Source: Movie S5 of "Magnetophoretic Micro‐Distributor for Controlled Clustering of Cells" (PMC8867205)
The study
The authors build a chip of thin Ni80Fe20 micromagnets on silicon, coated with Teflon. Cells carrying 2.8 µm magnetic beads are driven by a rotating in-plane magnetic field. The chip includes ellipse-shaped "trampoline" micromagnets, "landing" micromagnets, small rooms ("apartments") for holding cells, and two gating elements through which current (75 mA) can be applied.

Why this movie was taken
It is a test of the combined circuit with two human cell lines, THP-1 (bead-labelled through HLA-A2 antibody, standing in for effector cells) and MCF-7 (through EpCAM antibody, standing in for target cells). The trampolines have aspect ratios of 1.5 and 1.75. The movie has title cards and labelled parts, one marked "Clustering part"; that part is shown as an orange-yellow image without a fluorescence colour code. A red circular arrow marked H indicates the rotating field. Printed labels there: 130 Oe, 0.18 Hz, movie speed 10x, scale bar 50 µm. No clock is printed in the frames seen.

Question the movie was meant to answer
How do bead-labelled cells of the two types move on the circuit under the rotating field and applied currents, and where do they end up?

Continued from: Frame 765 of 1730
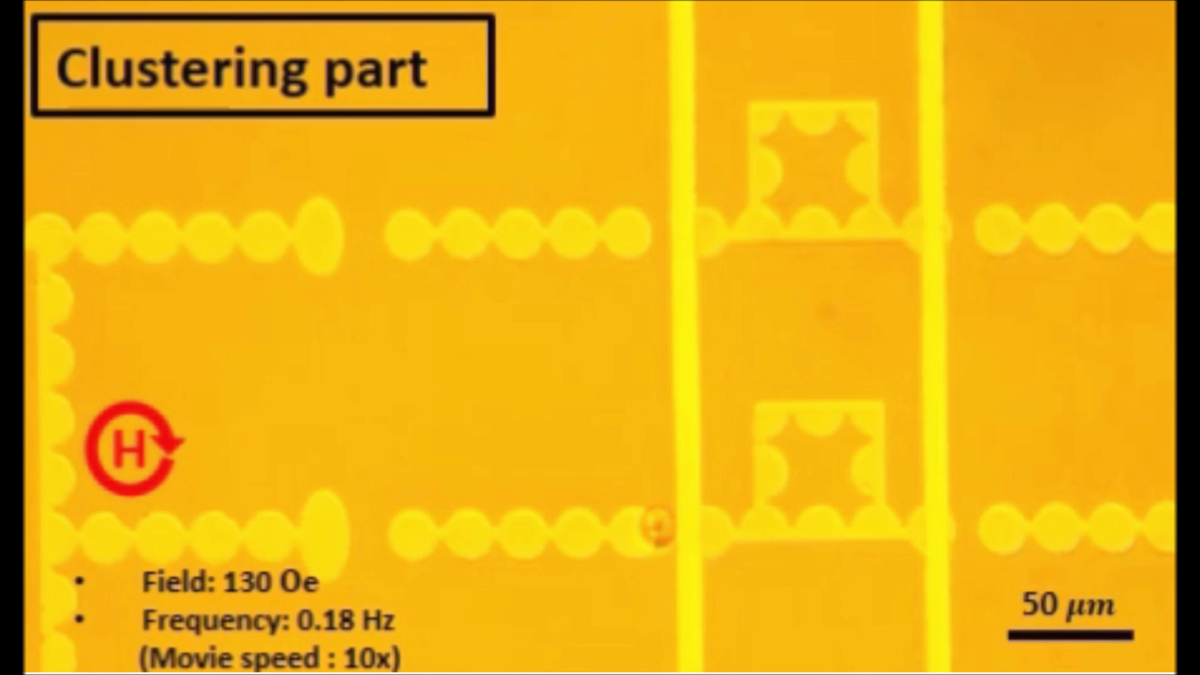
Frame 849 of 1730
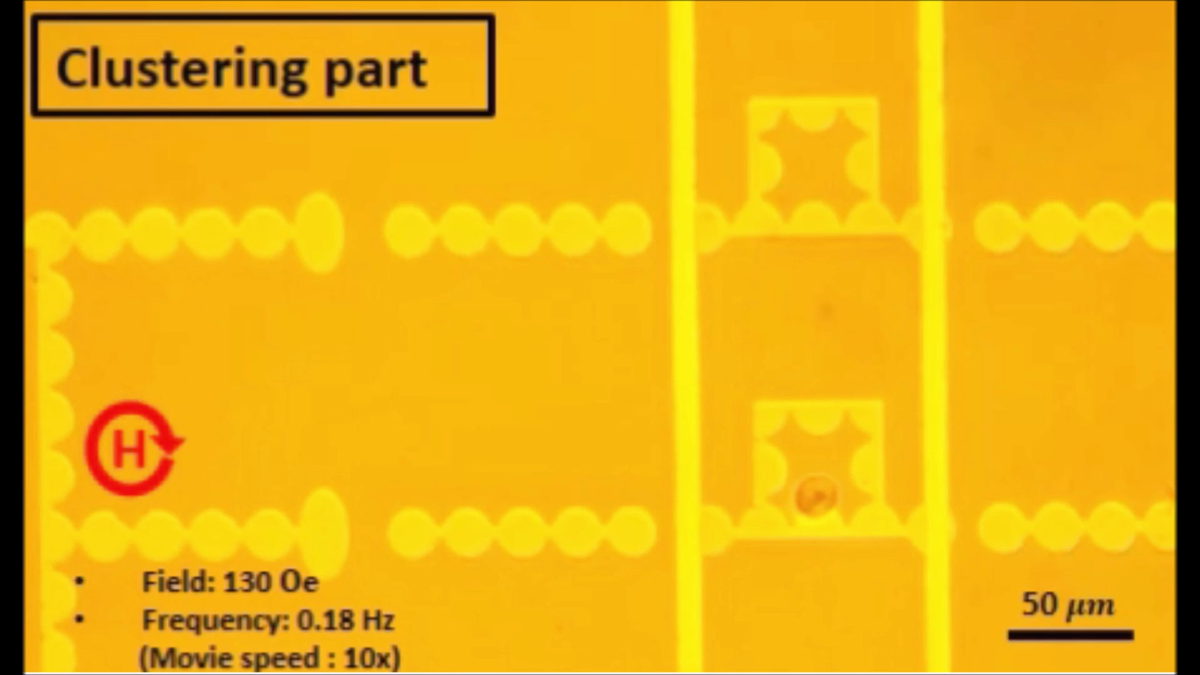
The small THP-1 cell has been let through the gate and into the lower room, so both size classes have now been shown entering their own branch's room. It stayed briefly on the last landing disc, then jumped the conductor to the first magnet beyond in a small fraction of a field turn. It shifted around that magnet's rim for a turn or more, then was towed to the foot of the near wall and over it to the middle lobe of the base, about 45 µm in roughly four turns altogether. The pace was uneven: long waits, then a last step of nearly 20 µm in about half a turn. On the disc rows the cell cleared about one disc per half turn, as expected if both poles attract a bead and the pattern repeats every half cycle (PMC8224445). The gate and wall therefore probably delay the hand-over between magnets.

The brief hold and abrupt jump suggest that the bead escaped one magnetic well and fell into another, probably helped by the announced current, though no current-off attempt is shown. The free passage argues against Teflon adhesion. The cell remains round, with its probable bead still visible and no blebs. It has not yet circled inside, so retention remains untested.

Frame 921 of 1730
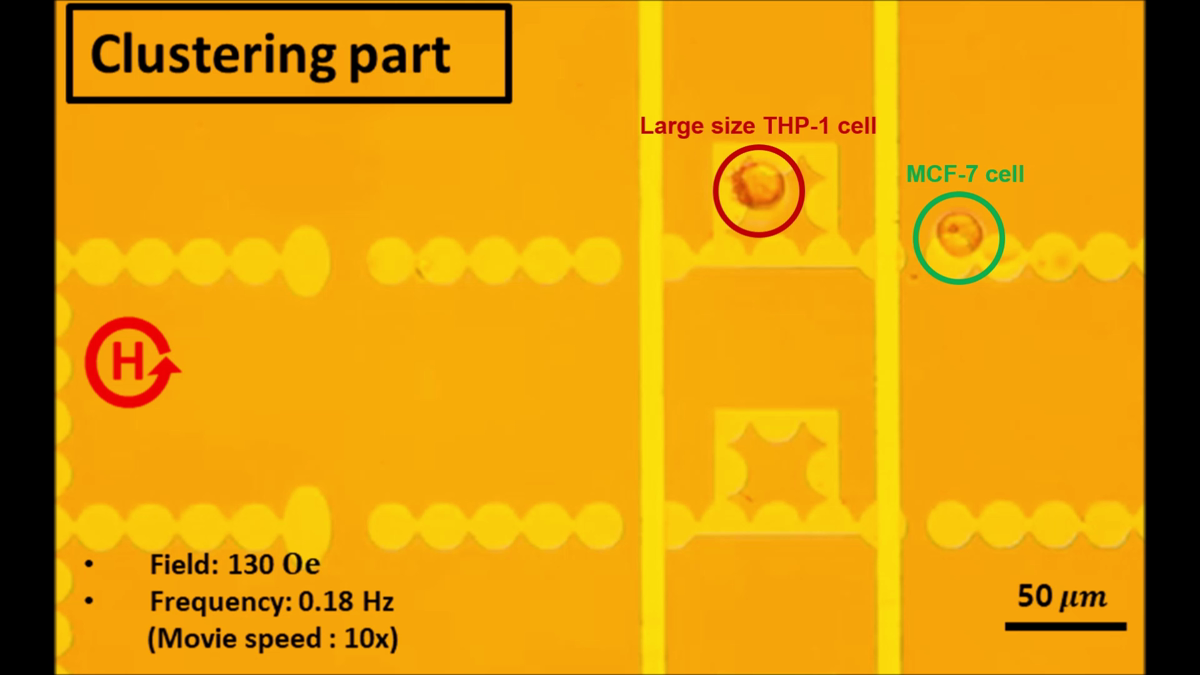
The system is now set to bring in the second partner: an MCF-7 cell waits on the upper row beyond the second conductor, while a large THP-1 cell already occupies the upper room. The field marker now indicates counterclockwise rotation, the reverse of before. Poles along the row's upper edge should therefore travel back toward the rooms, delivering MCF-7 from the opposite side. No transport is visible yet.

The MCF-7 cell is round, without spreading or protrusions, as expected of an epithelial cell detached from its neighbours. A dark spot within its outline is probably its EpCAM-bound bead. The THP-1 cell looks different: its far-wall side carries a row of dark knobs about 3 µm across, the size of the beads, so it probably holds several, though blebs of that size cannot be excluded. Both cells are roughly 20 µm wide, so entry side and timing, more than size, would bring the two together.

The THP-1 cell sits deep in its room, about 80 µm from MCF-7, so neither contact nor killing can be inferred. This is a new clip: the empty lower room does not show escape, and retention during reversed rotation remains to be tested.

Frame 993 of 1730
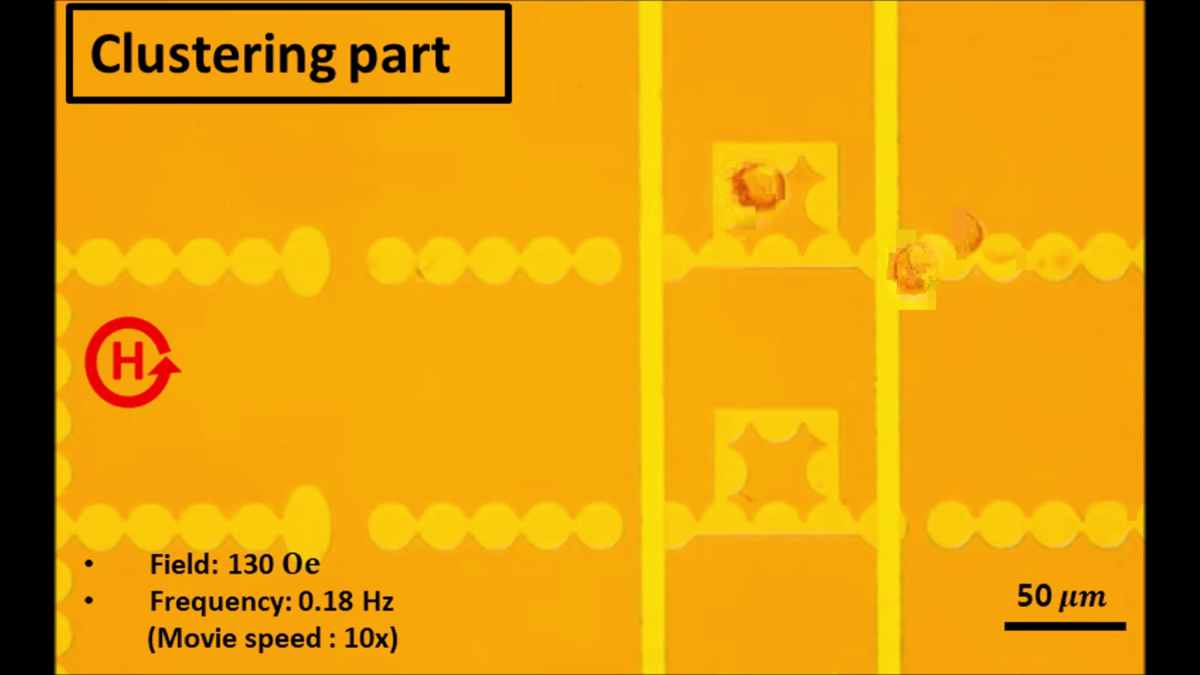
The MCF-7 cell is now being towed toward the THP-1 cell's room, so an EpCAM-held bead carries its cell as an HLA-A2-held bead does. After the held introduction, the cell moved from the top of the first disc to the side facing the second conductor and then lower along it, about 25 µm within one or two field turns at typical playback rates. This counterclockwise path matches the reversed field and supports the predicted delivery from the opposite side. The blocky outline and the remnant left behind are video compression, not fragmentation, blebbing or a second cell.

The MCF-7 cell has not crossed the conductor. Its bead probably sits in the disc's magnetic well, and no current marker has appeared, so the gate is not yet tested here.

The THP-1 cell stays in the same part of its room as rotation begins, an early sign of retention, though magnetic holding and adhesion cannot be separated. The cells remain far apart, without contact.

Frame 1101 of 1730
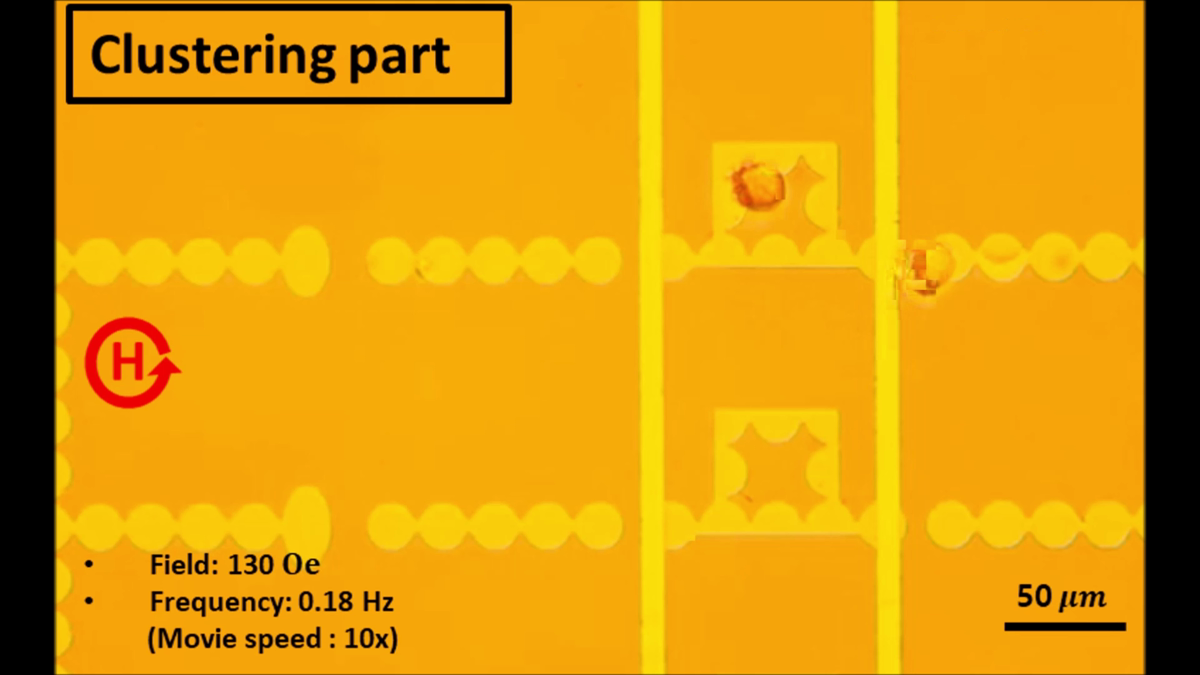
The MCF-7 cell is held at the second gate, on the side of the last disc facing the conductor, just as both THP-1 cells were held at the first gate. The stop therefore appears in both cell types and from both directions, which favours a magnetic well that traps the bead over any difference between HLA-A2 and EpCAM attachment.

The cell stays round, with its probable bead low on the conductor side, before and throughout the "Current On" marker. Neither it nor the THP-1 cell even rocks, although unbroken recording at typical playback rates would span several field turns. The picture is probably frozen for the announcement, so the stillness shows neither gate failure nor THP-1 retention.

As the marker disappears, the MCF-7 image breaks up toward the conductor. This may be the start of release, but compression hides the cell's true edge, so crossing is not yet shown. The partners remain well apart.

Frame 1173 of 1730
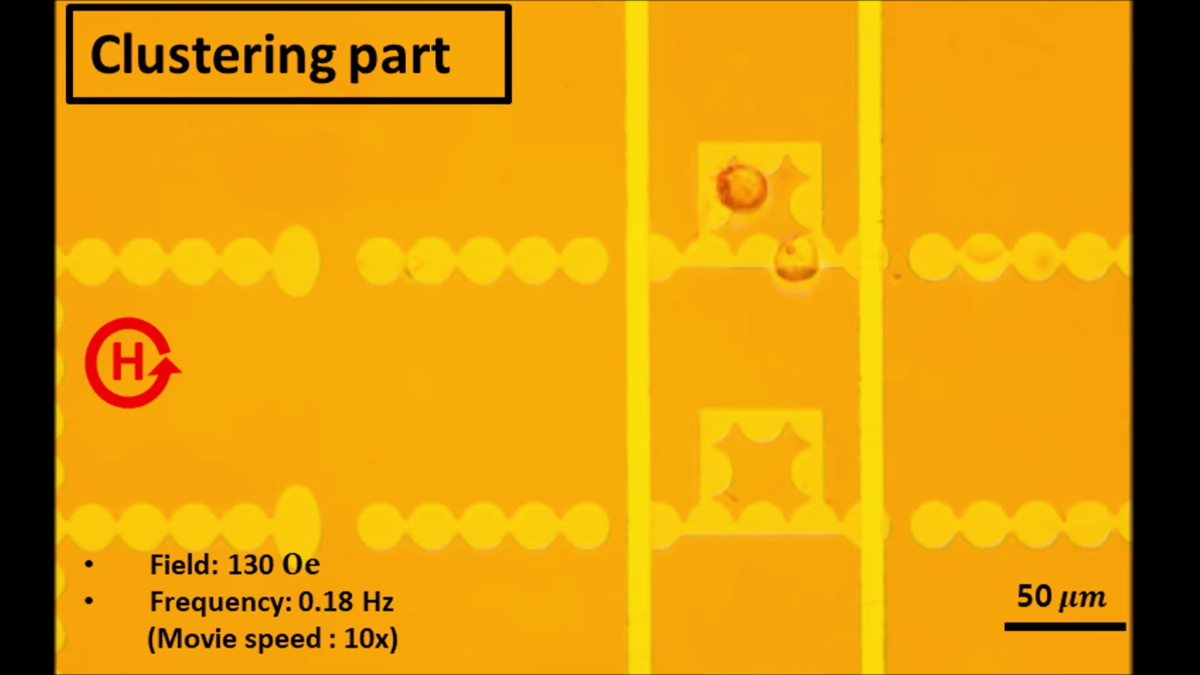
The second gate has released the MCF-7 cell, which is now coming over the base of the THP-1 cell's room from the opposite side. It passed the conductor within about one field turn at typical playback rates, swinging below the row, then hung under the rail beside the first magnet beyond for one or two turns. Next it rode up onto the lobed base. Its dark spot, probably the EpCAM-bound bead, has reached the inner edge between two base lobes, while the body still straddles the rail, so entry is under way but not complete. The crossing followed the current marker, consistent with a lowered barrier, though rotation alone is still not excluded. During the pause the bead stayed at the track-facing edge while the body projected outward, so the magnet holds the bead and the cell hangs from it.

The THP-1 cell keeps its place to about 1 µm through roughly four turns, in which the MCF-7 cell is towed tens of micrometres. A bead following the poles should have moved, so this stillness points to adhesion or to several pinned beads and is weak evidence of magnetic retention. Bead-sized dark knobs still line its far-wall side; they are probably beads, but blebs cannot be ruled out there. The MCF-7 outline is smooth. The cells are about 40 µm apart centre to centre, still without contact.

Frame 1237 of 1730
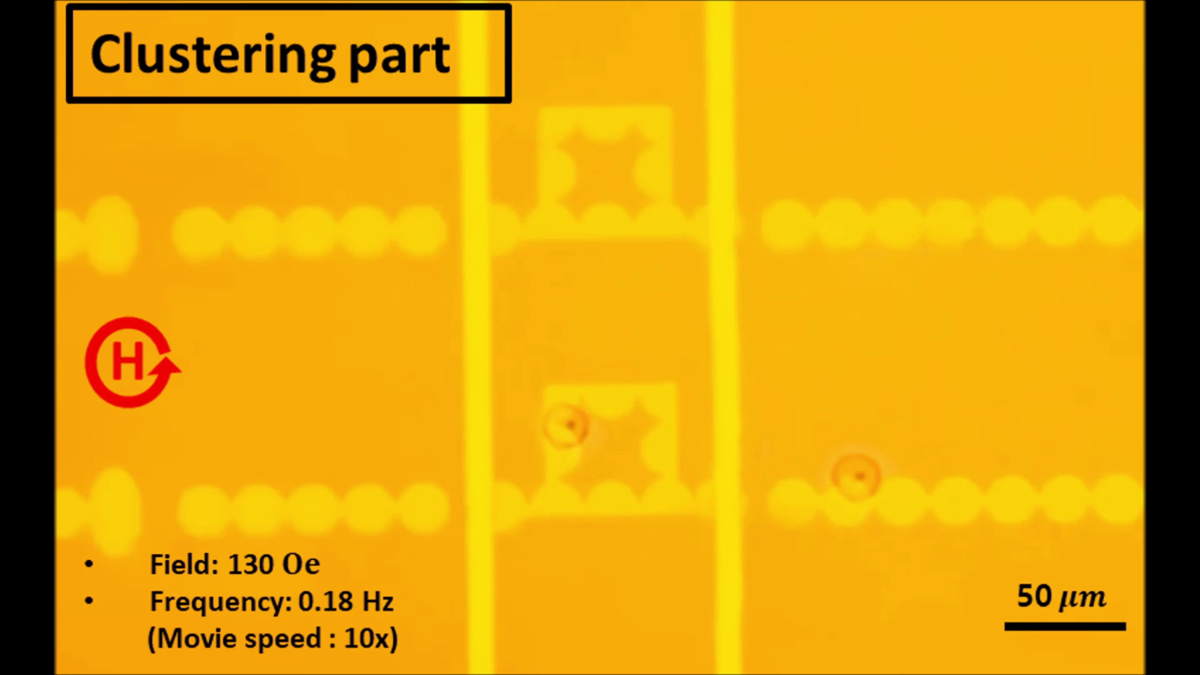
The same pairing scheme is now set up on the lower branch: a small THP-1 cell already sits deep in the lower room, against its far wall, while an MCF-7 cell waits two discs beyond the second conductor. The field is still marked counterclockwise, so poles on the row's upper edge, where the MCF-7 cell rests, should carry it toward the gate. Neither cell has visibly moved, even as the labels disappear. The picture is probably held for the introduction, so the stillness is not evidence of THP-1 retention or of MCF-7 adhesion.

Both cells are round, and each has a dark central spot, probably its bead. The THP-1 cell is only slightly narrower than the MCF-7 cell, and defocus blurs their edges, so bleb-free membranes cannot be confirmed. They are over 100 µm apart.

The previous pair was last seen still separated, so its contact is not shown. The empty upper room reflects the new clip, not escape.

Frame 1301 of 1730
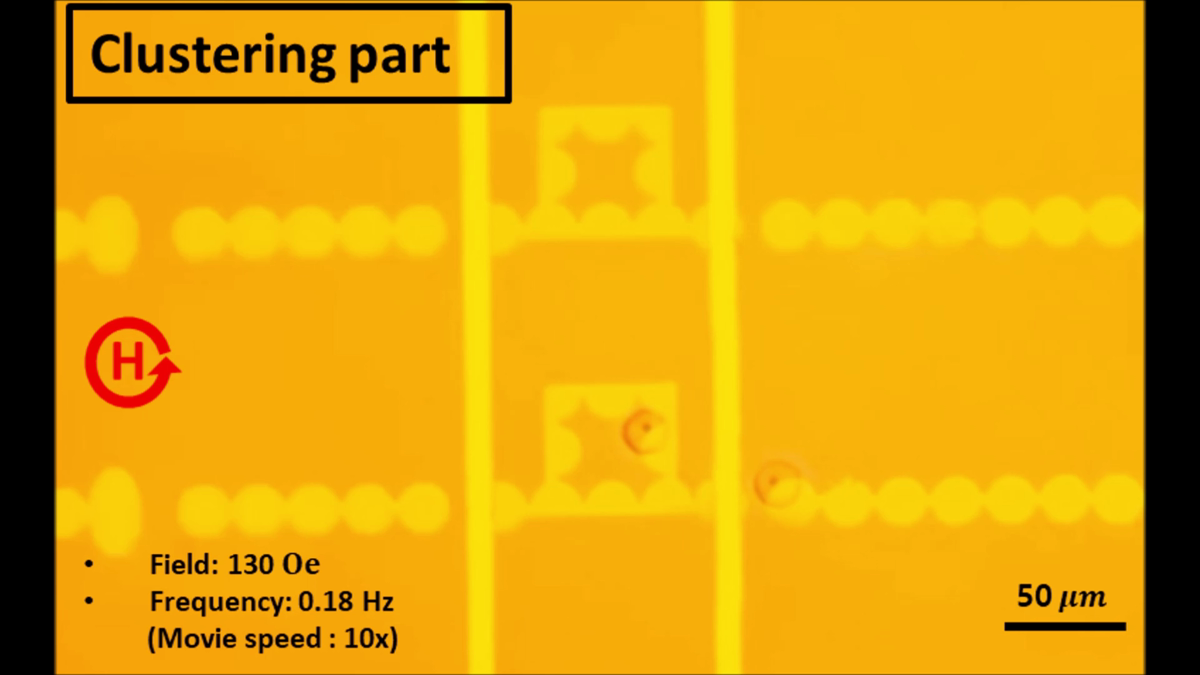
The small THP-1 cell is circulating inside its room, which is the first direct sign that magnetic poles, not adhesion, keep a cell there. Under the counterclockwise field it travelled clockwise around the inner wall, over the top lobe to the lobe facing the second conductor, roughly 35 µm in perhaps three or four field turns. That opposite sense is expected: the pole circles each lobe counterclockwise, but only the inward face is open to the bead, so successive lobes pass the cell clockwise. The room's walls and base form one closed outline of magnetic film, and the cell has kept to its inner edge, although a full lap is not yet shown.

At the same time the MCF-7 cell was towed toward the room. It lingered in the notch between discs, advanced quickly over the last disc, and has now stopped on the side facing the conductor, the same holding point as before. Both cells are still at the end, possibly because the picture is held again. They are about 60 µm apart and not touching; each is round with its probable bead visible.

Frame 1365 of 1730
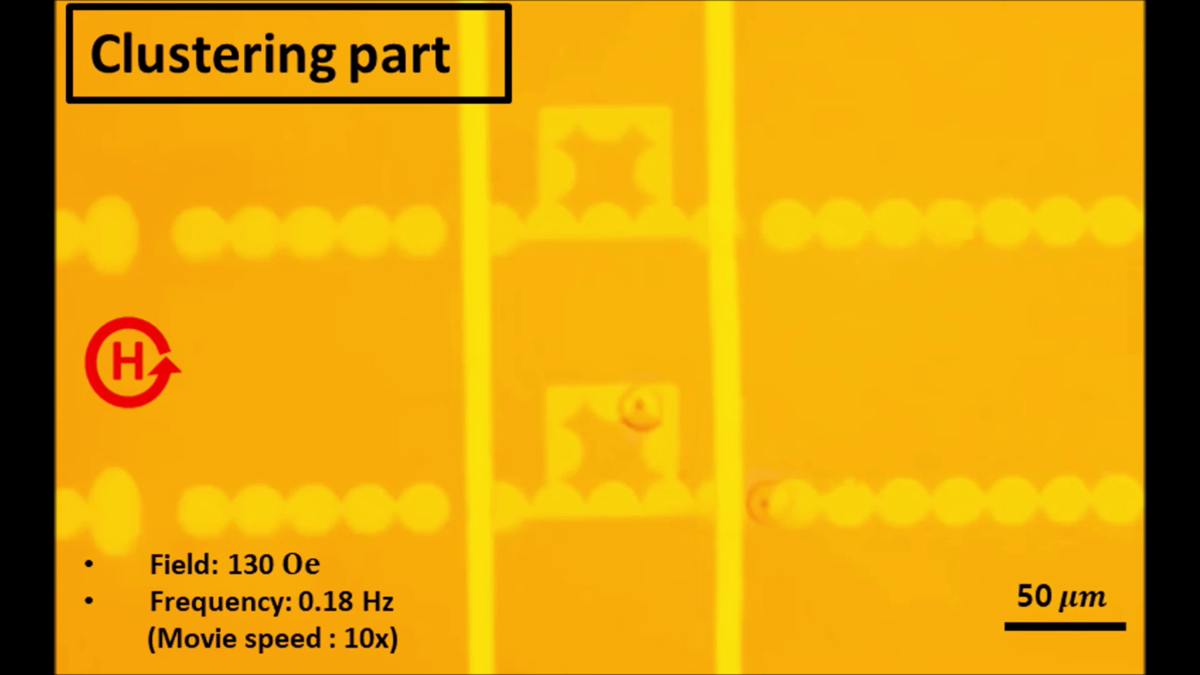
The MCF-7 cell is now held at the second gate facing the lower room, with the THP-1 cell waiting inside. Its place on the conductor-facing side of the last disc is about 10 µm farther down than at the previous stop, as the counterclockwise path of an EpCAM-held bead would predict. The movement itself is not shown: the shift falls at the join between one held picture and the next, where the marker comes on. Both cells then stay fixed throughout "Current On" and as it disappears. Because not even the THP-1 cell rocks, the picture is probably frozen again, so this shows neither gate failure nor adhesion.

Across the same join the small THP-1 cell changes from the lobe facing the conductor to the room's upper corner, about 10 µm back. It may have slipped backward as poles on neighbouring lobes competed for the bead, or the join may hide part of a turn or more. The cell is still inside and has evidently moved, which favours magnetic holding over adhesion.

The cells remain well over one diameter apart, round, and without contact.

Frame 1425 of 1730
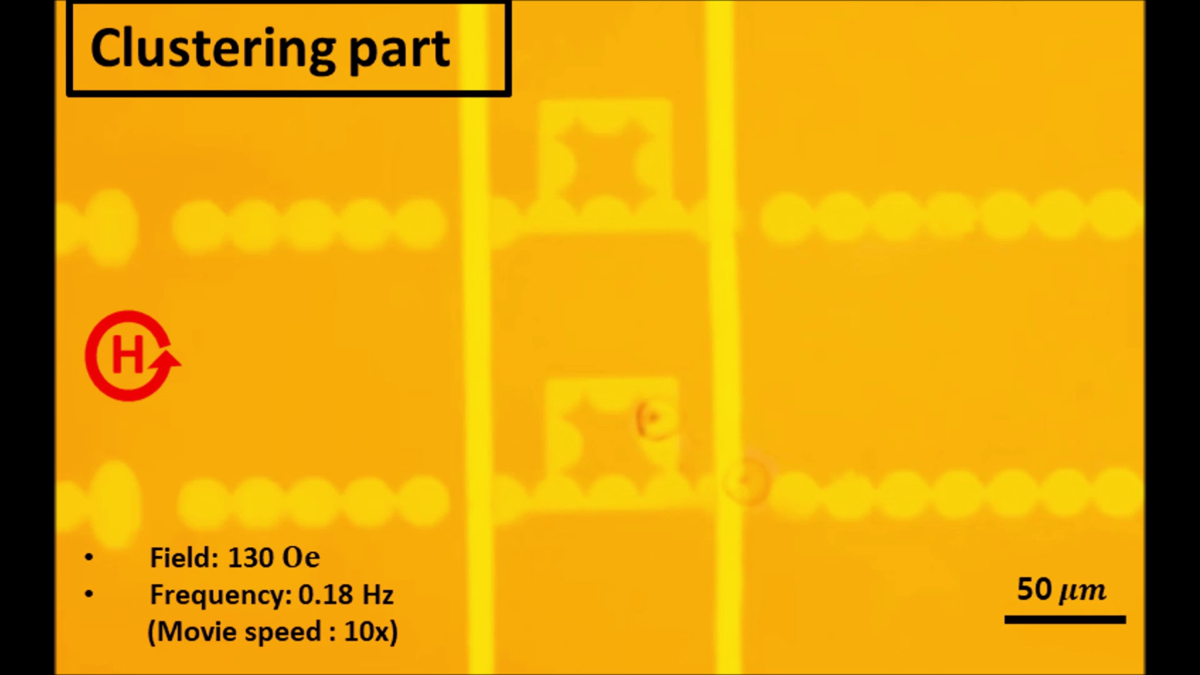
The second gate appears to be releasing the MCF-7 cell. Soon after the current marker, and within about one field turn at typical playback rates, it left the rim of the last disc and shifted about 10 µm, up and onto the conductor's outer edge. Simple counterclockwise rim-following would carry it farther down the disc, so its EpCAM-held bead is probably being drawn off that magnet's well toward the next one. It has not yet crossed.

The small THP-1 cell moved at the same time, about 10 µm from the upper corner to the lobe facing the conductor. This is a forward step in its clockwise sense. The backward shift before it fell across a join in the recording, so steady circulation and a slip back and forth at this corner both remain possible. The cell stays inside the room.

Both cells then stop together, probably because the picture is held again, so the pause does not show a failed gate. They are about 45–50 µm apart centre to centre. The faint streak between them is probably a compression trace, not a membrane bridge.

